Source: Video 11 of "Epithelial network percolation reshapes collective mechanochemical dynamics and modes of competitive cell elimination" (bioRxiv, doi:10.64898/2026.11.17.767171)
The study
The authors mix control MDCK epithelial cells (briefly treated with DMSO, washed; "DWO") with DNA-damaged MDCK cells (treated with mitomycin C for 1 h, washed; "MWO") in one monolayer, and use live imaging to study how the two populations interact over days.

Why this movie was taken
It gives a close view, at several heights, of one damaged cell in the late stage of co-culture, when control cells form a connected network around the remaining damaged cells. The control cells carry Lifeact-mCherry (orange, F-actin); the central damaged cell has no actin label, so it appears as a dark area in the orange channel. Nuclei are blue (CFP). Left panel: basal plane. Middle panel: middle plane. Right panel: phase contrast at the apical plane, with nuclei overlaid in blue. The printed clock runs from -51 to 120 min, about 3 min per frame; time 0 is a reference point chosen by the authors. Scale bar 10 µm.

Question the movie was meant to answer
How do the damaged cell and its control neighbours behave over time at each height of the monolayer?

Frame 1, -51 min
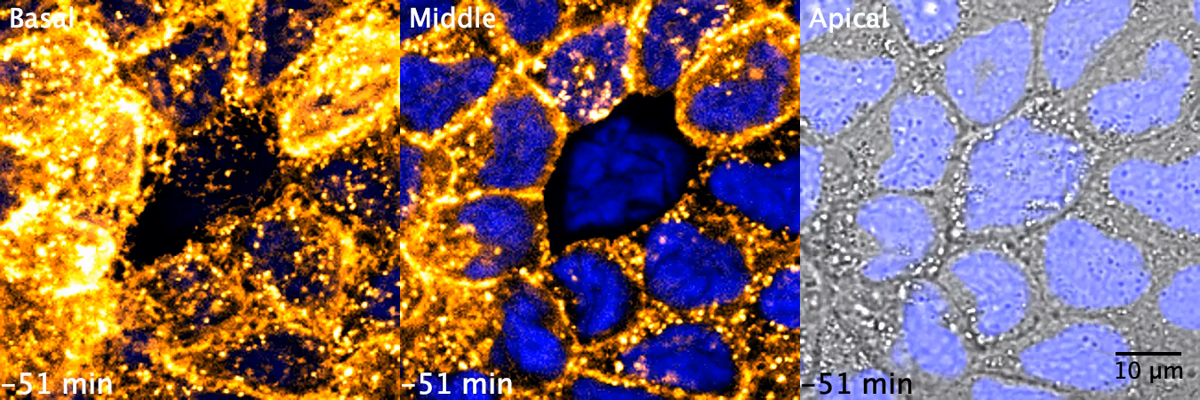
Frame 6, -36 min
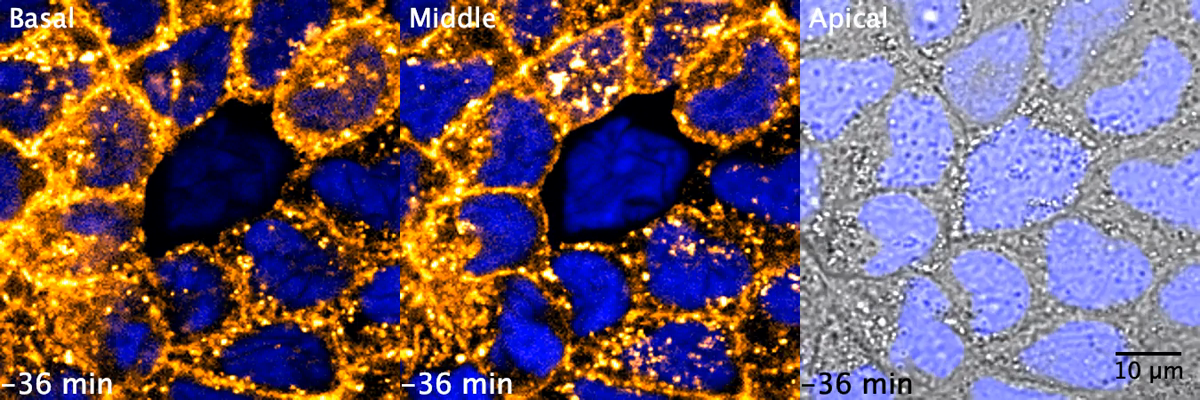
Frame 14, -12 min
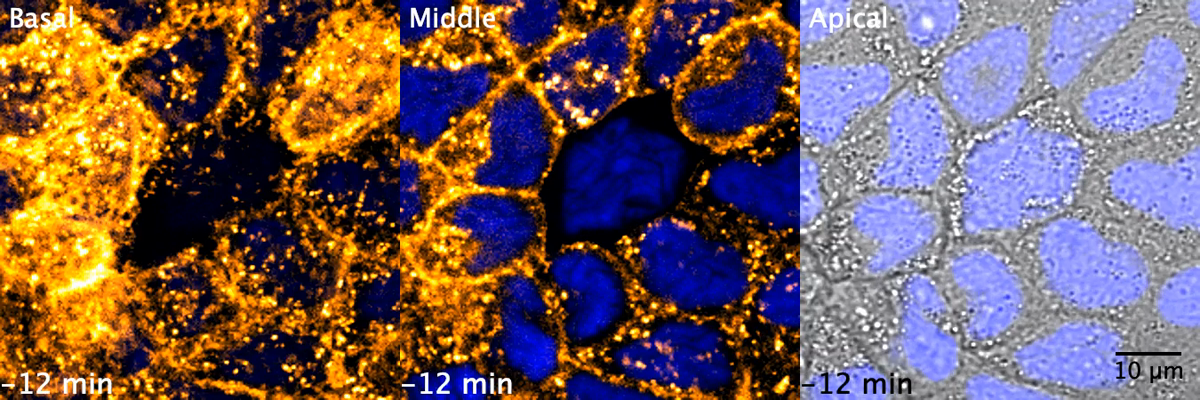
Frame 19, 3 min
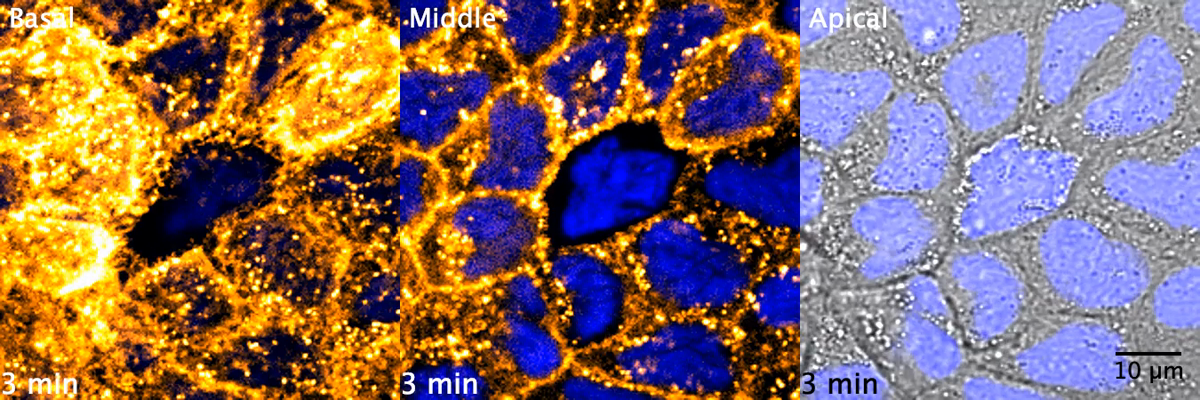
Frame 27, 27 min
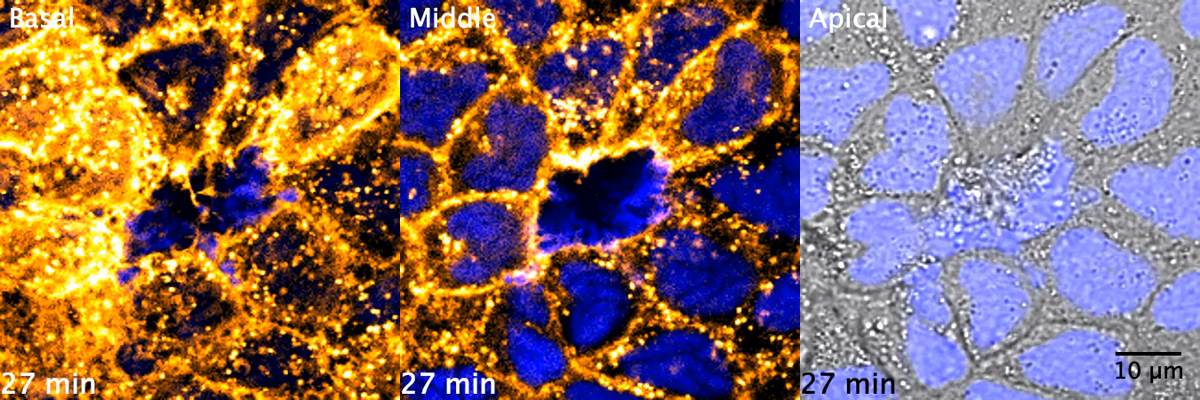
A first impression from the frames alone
Lifeact-positive strands lie beneath a damaged cell that still looks intact higher up. Seen: thin strands and puncta occupy the footprint at -51 and from about -12 to 0 min, while the mid-height outline is stable and the apical surface is calm. They disappear whenever the section rises. The lower-left part of the footprint stays clear. Inference: control cells probably keep a thin cryptic layer under the cell long before it dies, so it may lose substrate grip without losing junctional territory. The strands could instead be stationary adhesion remnants or membrane left by neighbours. No clear net advance precedes collapse, so a causal role is open.

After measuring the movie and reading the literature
Actin-channel specks under a still-intact damaged cell
In the one cell filmed (1 of 1), healthy neighbours' actin already reaches about 3 micrometres under the rim of a damaged cell 51 minutes before its nucleus shrinks, with unidentified specks deeper in, and most of the apparent growth of this cover before collapse follows changes in focus.

First, what could not be tested: whether the deep specks join a neighbour (no membrane label or z-stack), whether the damaged cell lost grip (no adhesion label), and whether the same occurs under undamaged cells or damaged cells that survive. This is 1 cell in 1 movie; 0 of 4 other movies opened can repeat it.

Seen: sharp specks and a few short strands in the Lifeact channel lie in the basal footprint at -51 min and again from about -18 to 0 min, while the middle plane is empty in 18 of 18 frames. The nucleus keeps its area until about time 0.

There are two components. The outer ~3 um is densely covered already at -51 min (0.50, 0.41, 0.25 per um) and the basal gap is smaller than the middle outline (272 vs 356 um2). Neighbour underlap is the likely reading. Deeper in, coverage is flat with distance, objects are mostly round, and much of the signal is unconnected in that plane. That goes against 'strands from neighbours'. Unlabelled cells in Videos 13-14 and in Fig. S6C carry detached orange granules, so granules of the damaged cell (40%) are as likely as neighbour actin (35%).

Visibility follows focus. Coverage under the target tracks coverage over 10 control nuclei (rho 0.97, 18 frames), and a CFP-only measure shows the section rising and returning. Frames 1 and 18 match in focus (0.686 vs 0.696) and in deep coverage (0.128 vs 0.138). The final-15-min fall in gap area, which the CFP measure alone left open, coincides with rising control-nucleus coverage (0.52 to 0.70). Against this: the outermost rim is fuller at 0 min (0.67 vs 0.50), and the early state rests on one frame. A small real advance is not excluded. After time 0 closure is real: deep coverage rises 0.14 to 0.52 by 15 min at steady focus.

The paper describes lamellipodia beneath the target and plots early underlap in Fig. 6D without comment; its rise and fall before time 0 resembles the focus excursion. The nearest known work already reports basal lamellipodia under dying MDCK cells and background fluctuations unrelated to death, and cryptic lamellipodia under intact junctions. What is left is a probable early rim underlap in one competition event and a caution about one curve. Cause, and loss of grip, are untested.

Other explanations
(a) Granules of the damaged cell (autofluorescence, transferred Lifeact, weak label), about 40% for the deep specks. For: detached orange granules in unlabelled cells before drug in Videos 13-14 (7.7-22 per 10^4 px against 0.6-1.8 in Video 9); Fig. S6C shows them over the nucleus and in the cytoplasm of the one post-percolation damaged cell pictured, before EGF; flat distance profile. Against: this cell's middle plane is empty in 18 of 18 frames, though its display floor may hide weak signal.
(b) Membrane or adhesion remnants on the glass, about 20%. For: isolated, close to the substrate, flat distance profile. Against: frame 1 vs 18 pattern correlation 0.10, inside the null maximum; yet at matched focus fixed debris should have repeated.
(c) Blur or compression, under 5%: recurs between frames (r 0.37), absent in the middle plane.
(d) A real lamellipodial advance before time 0, as the source says: about 15% as the main cause of the pre-time-0 gap fall; a small rim component is not excluded.
(e) Loss of substrate grip before loss of junctions: untested.

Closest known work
PMC7810754 (opened, passages read): MDCK neighbours send actin-labelled basal lamellipodia under a dying cell, sealing the base before apico-lateral shrinkage; spontaneous lamellipodial fluctuations unrelated to apoptosis 'usually exist in the monolayer'. Same: cells, mosaic actin label, basal-first order. Differs: mostly laser-induced death; protrusion scored as a response to caspase-3.
PMC8784505 (opened, passages read): cryptic lamellipodia beneath adjacent MDCK cells with apical junctions intact. Differs: migrating sheet, no dying cell.
PMC10173786 and PMC11473597: search abstracts only, not opened.
Left as new: rim underlap at least 51 min before nuclear shrinkage of a DNA-damaged competitor, in 1 cell.

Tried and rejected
Per-frame middle-plane masks leaked into dark neighbours (up to 559 um2), so fixed masks were used and the middle outline is trusted only for frames 1-7. Diagonal split of the core mask showed no asymmetry; a far lower-left lobe is clear. Long-lived fixed remnants not supported by frame 1 vs 18. Brightness-normalised thresholds weaken but do not remove the focus dependence. No duplicate frames. Videos 13/14 are unsuitable as a repeat but exposed the granule rival.

